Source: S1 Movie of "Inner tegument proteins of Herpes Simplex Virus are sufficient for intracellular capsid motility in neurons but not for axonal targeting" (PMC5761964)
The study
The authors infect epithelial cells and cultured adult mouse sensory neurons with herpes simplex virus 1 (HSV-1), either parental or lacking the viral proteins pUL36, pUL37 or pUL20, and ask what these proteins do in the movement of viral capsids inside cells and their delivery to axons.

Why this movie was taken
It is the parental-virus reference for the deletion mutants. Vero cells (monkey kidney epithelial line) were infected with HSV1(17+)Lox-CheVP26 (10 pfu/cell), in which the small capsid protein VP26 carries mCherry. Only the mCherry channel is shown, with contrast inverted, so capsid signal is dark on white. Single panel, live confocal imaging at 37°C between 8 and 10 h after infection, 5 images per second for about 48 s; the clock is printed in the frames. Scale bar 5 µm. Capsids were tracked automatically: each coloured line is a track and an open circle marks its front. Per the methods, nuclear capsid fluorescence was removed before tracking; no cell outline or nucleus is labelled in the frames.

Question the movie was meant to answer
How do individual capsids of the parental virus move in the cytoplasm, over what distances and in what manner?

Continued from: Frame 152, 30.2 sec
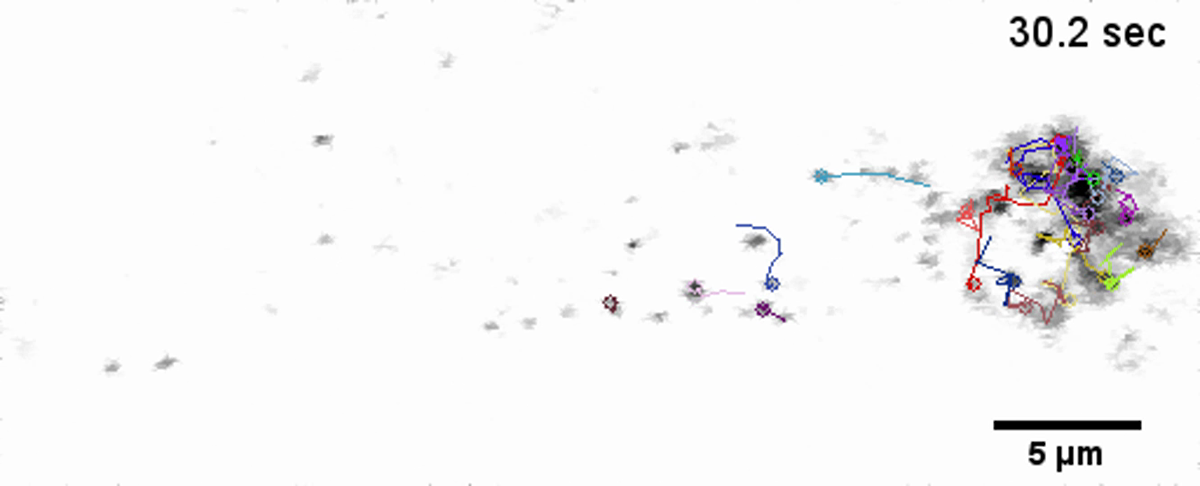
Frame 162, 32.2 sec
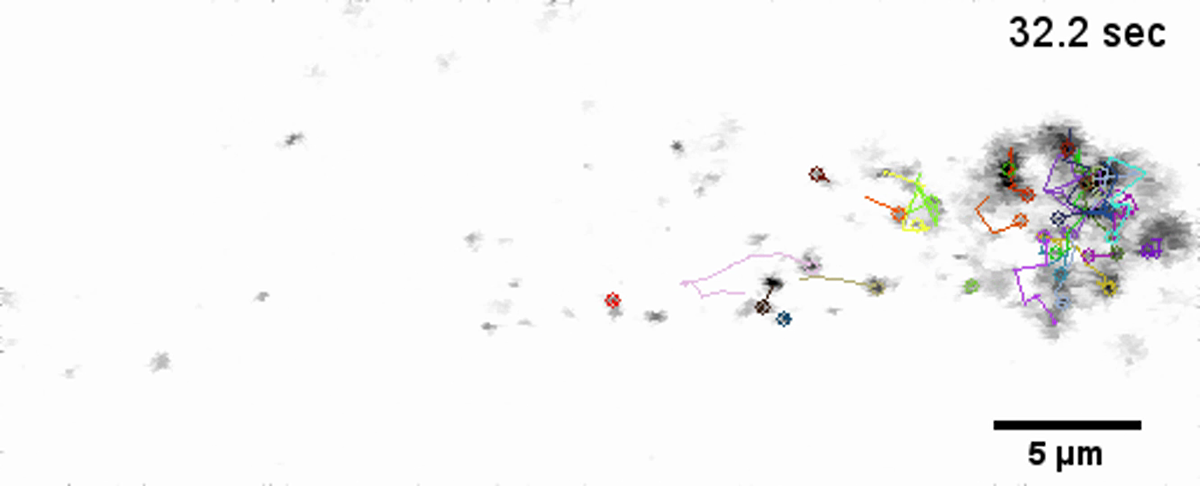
Long-range bidirectional transport gains support outside the patch. The capsid that stepped 1.7 µm outward by 30.2 s turns around and, after about 31 s, runs about 4 µm toward the gathering site at roughly 3 µm/s. Its path passes close to an earlier neighbour, but its endpoint was empty. A second capsid runs ahead on a nearly parallel line, about 2.5 µm inward from 31.4 to 32.2 s, also into a vacant site. Similar speed, direction and course suggest dynein on a shared microtubule bundle, if minus ends lie toward the patch.

The far-peripheral capsid that had been advancing inward now retreats about 1.5 µm between 30.4 and 31.2 s, probably a motor switch, while its neighbour stays held. One row capsid and the endpoint capsid of the earlier outward track also stay held.

In the patch, one track descends about 3 µm to the lower margin, again onto an occupied site. A compact capsid held near the lower margin, on the side facing the periphery, until 31.6 s leaves its site or the focal plane, and the upper core thins.

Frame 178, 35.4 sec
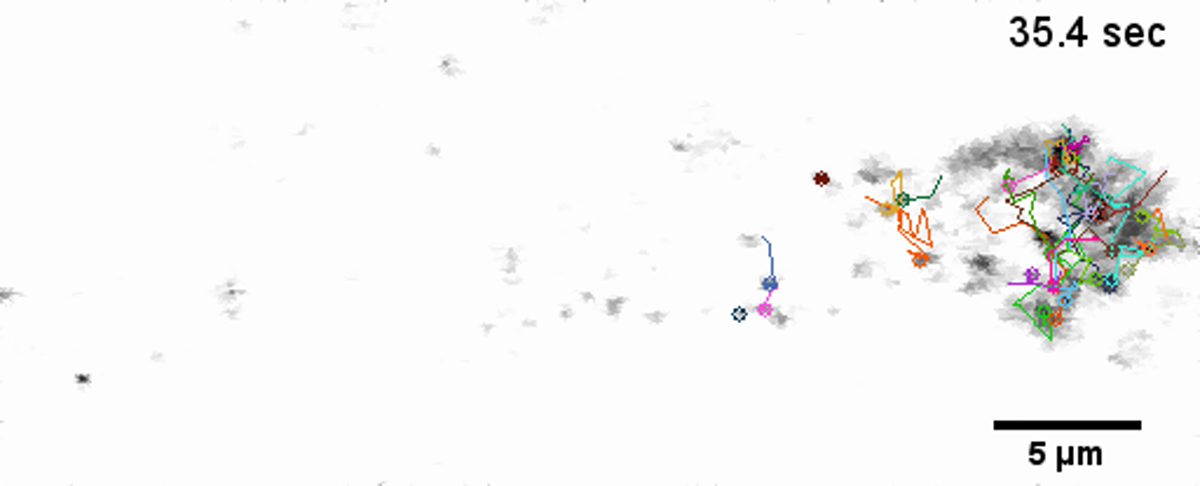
The two parallel runners probably complete delivery to the gathering site, so a long inward journey can end in the same holding state seen elsewhere. The leading capsid appears to go about 3 µm farther by 33.2 s at roughly 3 µm/s, then stops at the patch's outer lower edge. The second follows the same line for about 4 µm, slowing by 33.8 s. Successive spots support this better than the tracks, which seem to swap identity: another track jumps onto the leader and the leader's own passes to the follower. A capsid already sat near the endpoint; that spot strengthens until 34.8 s, as if arrivals joined it. Slowing of both there suggests crowding or docking on membrane rather than one motor failing.

Outside, the row and near-patch capsids stay held; a late 1.6 µm hop leaves its starting site filled, so is probably mislinked. Within the patch, the dense inner focus disperses after 34.8 s, while an arc of capsids roughly 3 µm long appears along the upper outer margin, through redistribution or focus change.

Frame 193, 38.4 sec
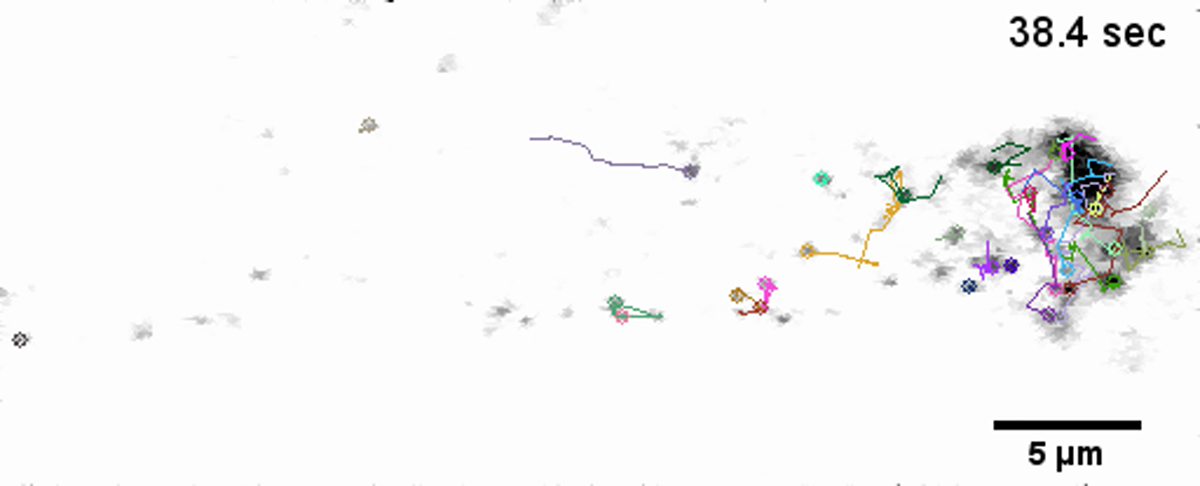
Long-range inward transport gains its clearest case so far. In the mid-periphery, one capsid covers about 5.4 µm toward the gathering site from 36.4 to 38.4 s, holding 2.5 to 3 µm/s along a gently bent path that looked empty beforehand. It ends slightly to one side of existing capsids, not on them, so mislinking is unlikely. Dynein on a microtubule fits, if the patch surrounds the organizing centre.

Traffic probably also goes outward: a capsid near the patch moves about 3 µm away, hesitates with a brief reversal at 37.4 to 38.0 s, then resumes into an apparently vacant site, as expected for intermittent kinesin engagement. Its crowded start keeps identity uncertain.

Holding continues alongside. One capsid just outside the patch stays put although its track is renumbered, and the earlier runners' arrival site remains occupied, supporting docking. A 1.6 µm out-and-back hop in the row links two occupied sites, so is probably mislinked.

In the patch, the upper outer arc breaks into foci that fade, while the inner upper region becomes densest by 38.4 s, by redistribution or focus change.

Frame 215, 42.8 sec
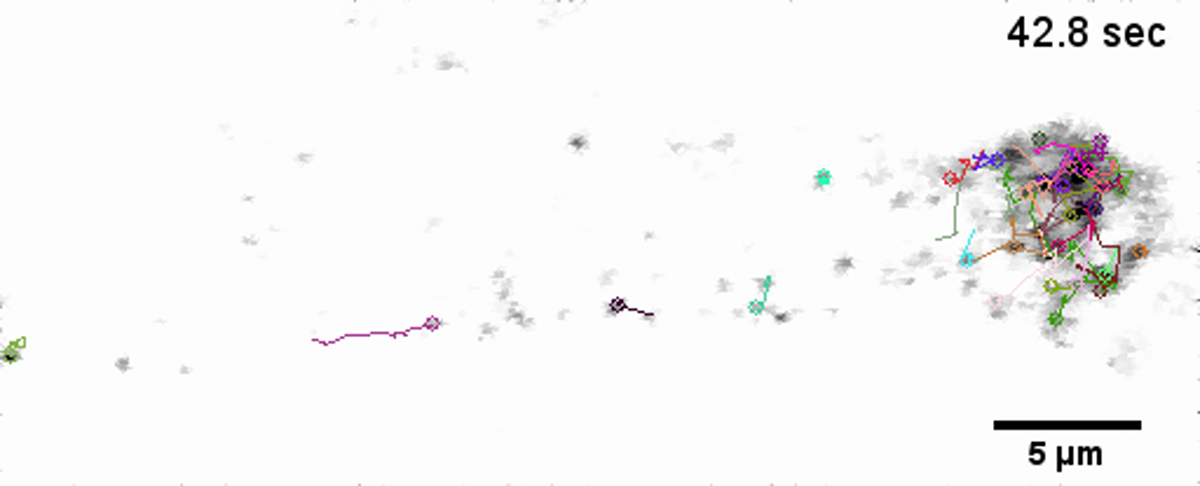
Both long runners of the previous interval go much farther, in opposite directions. The inward one keeps its pace, probably passes close beside the capsid held just outside the patch and nears the patch edge by 40.2 s, about 11 µm since 36.4 s at near 3 µm/s. The outward capsid, after a short stop at about 39 s, is lost by its track, which turns onto an occupied row site; yet a spot carries on through empty cytoplasm for about 8 µm between 39.2 and 42.0 s, also near 3 µm/s, then stalls. Outward transport is thus as fast and long as inward, so both motor directions seem available to parental capsids.

Another capsid heads inward from 40.6 s along the line of the peripheral row. It moves near 3 µm/s, almost stalls from 41.4 to 42.0 s, then resumes, covering about 4 µm by 42.8 s, which fits repeated motor engagement. A far-peripheral capsid lingers, then moves about 1.5 µm farther out by 39.8 s.

One capsid between row and patch stays anchored throughout. Within the patch, the dense upper core persists to 42.0 s, then disperses; a second focus facing the periphery comes and goes, through internal redistribution or focus change.

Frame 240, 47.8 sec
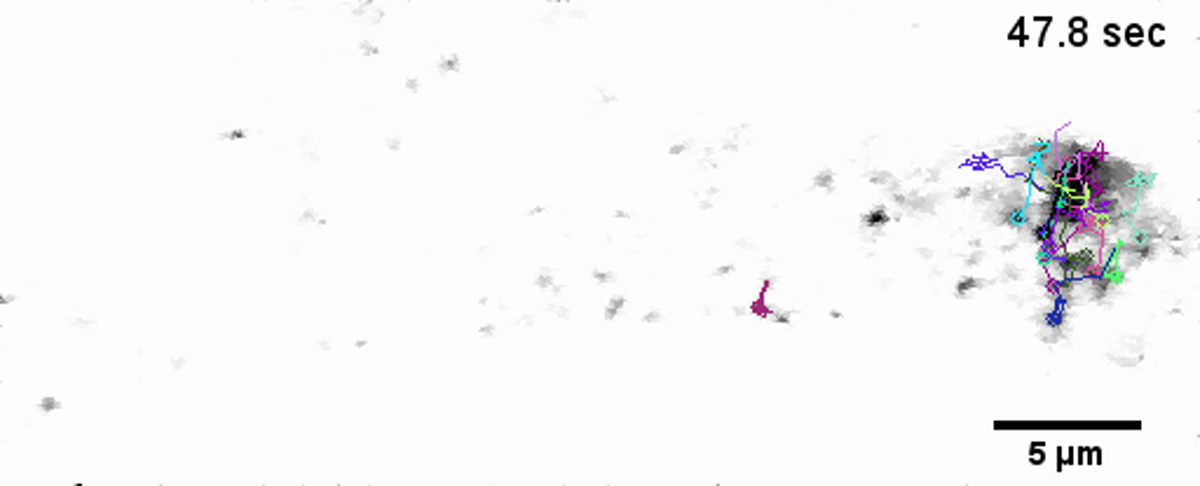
The inward runner probably continues beyond the row's crowded part. Its first track ends there on an occupied site at 43.6 s, but a new one appears ahead by 44.4 s and advances along the same line at a similar pace. If it is one capsid, it covers nearly 10 µm between 40.6 and 45.2 s, near 2 µm/s overall including its stall, consistent with dynein if minus ends lie toward the patch. It then stops beside a held capsid and shifts sideways about 1 µm, so delivery to the gathering site is not seen.

A capsid between row and patch stays anchored, as it has in every frame, and another drifts about 1 µm away from the patch, then nearly holds from 45.4 to 47.8 s. Inside, one capsid jiggles at the upper edge facing the periphery, then moves about 3 µm into the interior. Others hold at the lower margin for 2 to 5 s, supporting docking.

The movie therefore shows parental capsids combining durable anchoring with runs of several to more than 10 µm, inward and outward, near 3 µm/s; motors and microtubules remain inferred.

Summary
HSV-1 capsids leaving the nucleus are too large to diffuse far through crowded cytoplasm, so other work has them relying on dynein and kinesins along microtubules. Here, VP26-mCherry capsids crowd into a cytoplasmic gathering site about 6 µm across, perhaps near assembly membranes. The site lasts all 48 s while its dense foci disperse and re-form, through shuttling or focus change. Outside it, many capsids stay within a few tenths of a micron, including several in a peripheral row that points toward the site.

Others run far, in both directions, mostly near 3 µm/s. Outward, one covers about 10 µm (4.8 to 7.8 s), another about 12 µm (25.4 to 29.4 s) and a third about 8 µm (39.2 to 42.0 s). Inward, capsids cover about 5 µm (8.8 to 10.4 s), 6 µm (14.2 to 16.2 s), 8.5 µm (20.4 to 23.0 s) and 11 µm (36.4 to 40.2 s). Two more probably reach the site on parallel lines (31 to 34 s). Some pause, resume or reverse. Motors probably drive the runs, with stops reflecting disengagement or docking.

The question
Parental capsids in the cytoplasm combine durable holding, short local movements and fast directed runs of about 5 to 12 µm, inward and outward, with pauses and reversals. Related pseudorabies capsids in Vero cells run about 4 to 10 µm at 1 to 5 µm/s, and this stops when microtubules are depolymerized [PMC8402756], so the same basis is likely here. The clearest frames are 5.4 to 7.8 s, 26.0 to 29.4 s and 39.2 to 42.0 s for outward runs, 14.2 to 15.6 s, 20.4 to 23.0 s and 36.4 to 39.4 s for inward runs, and 21.4 to 23.6 s for a reversal. Many long runs are untracked or cut short by tracks that jump to neighbours, so drawn tracks understate run length. Inside the gathering site crowding makes distances unreliable. Seven paths exceed 8 µm here, some with a doubtful join or end, against at most one in each of the study's ΔUL36, ΔUL37 and ΔUL20 movies, no more than chance linking gives there. That is one field per virus. No motor or microtubule is labelled.

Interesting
1. One capsid site just outside the gathering site is occupied in every frame and one far-peripheral site in 99% of them; sites in the row are filled in about 77 to 100%, against about 5% for typical positions between them. Meanwhile others run past. They may be docking points on membrane near a microtubule route. I am confident of the occupancy, less so that the same capsids stay. Test: co-image microtubules and trans-Golgi or endosomal markers, and bleach single spots to measure exchange.

2. At 26.8 to 27.0 s an outward capsid passes two inward ones on nearly the same line, at similar speeds. This suggests a microtubule bundle of mixed polarity, or one polarity used by opposing motors. Infection disrupts the microtubule-organizing centre and creates new nucleation sites [PMC7503644], so direction alone does not name the motor. Confidence in the crossing is fairly high. Test: label microtubules and plus ends, then inhibit dynein or kinesin-1 acutely.

3. Capsids reverse near 22.5 and 31 s and move at similar speeds either side of the first turn. Opposing motors may share one capsid, which binds both in cell-free work [PMC2900298], or it may switch between microtubules. Confidence is moderate. Test: faster imaging with labelled plus ends and separate inhibition of dynein and kinesin-1.

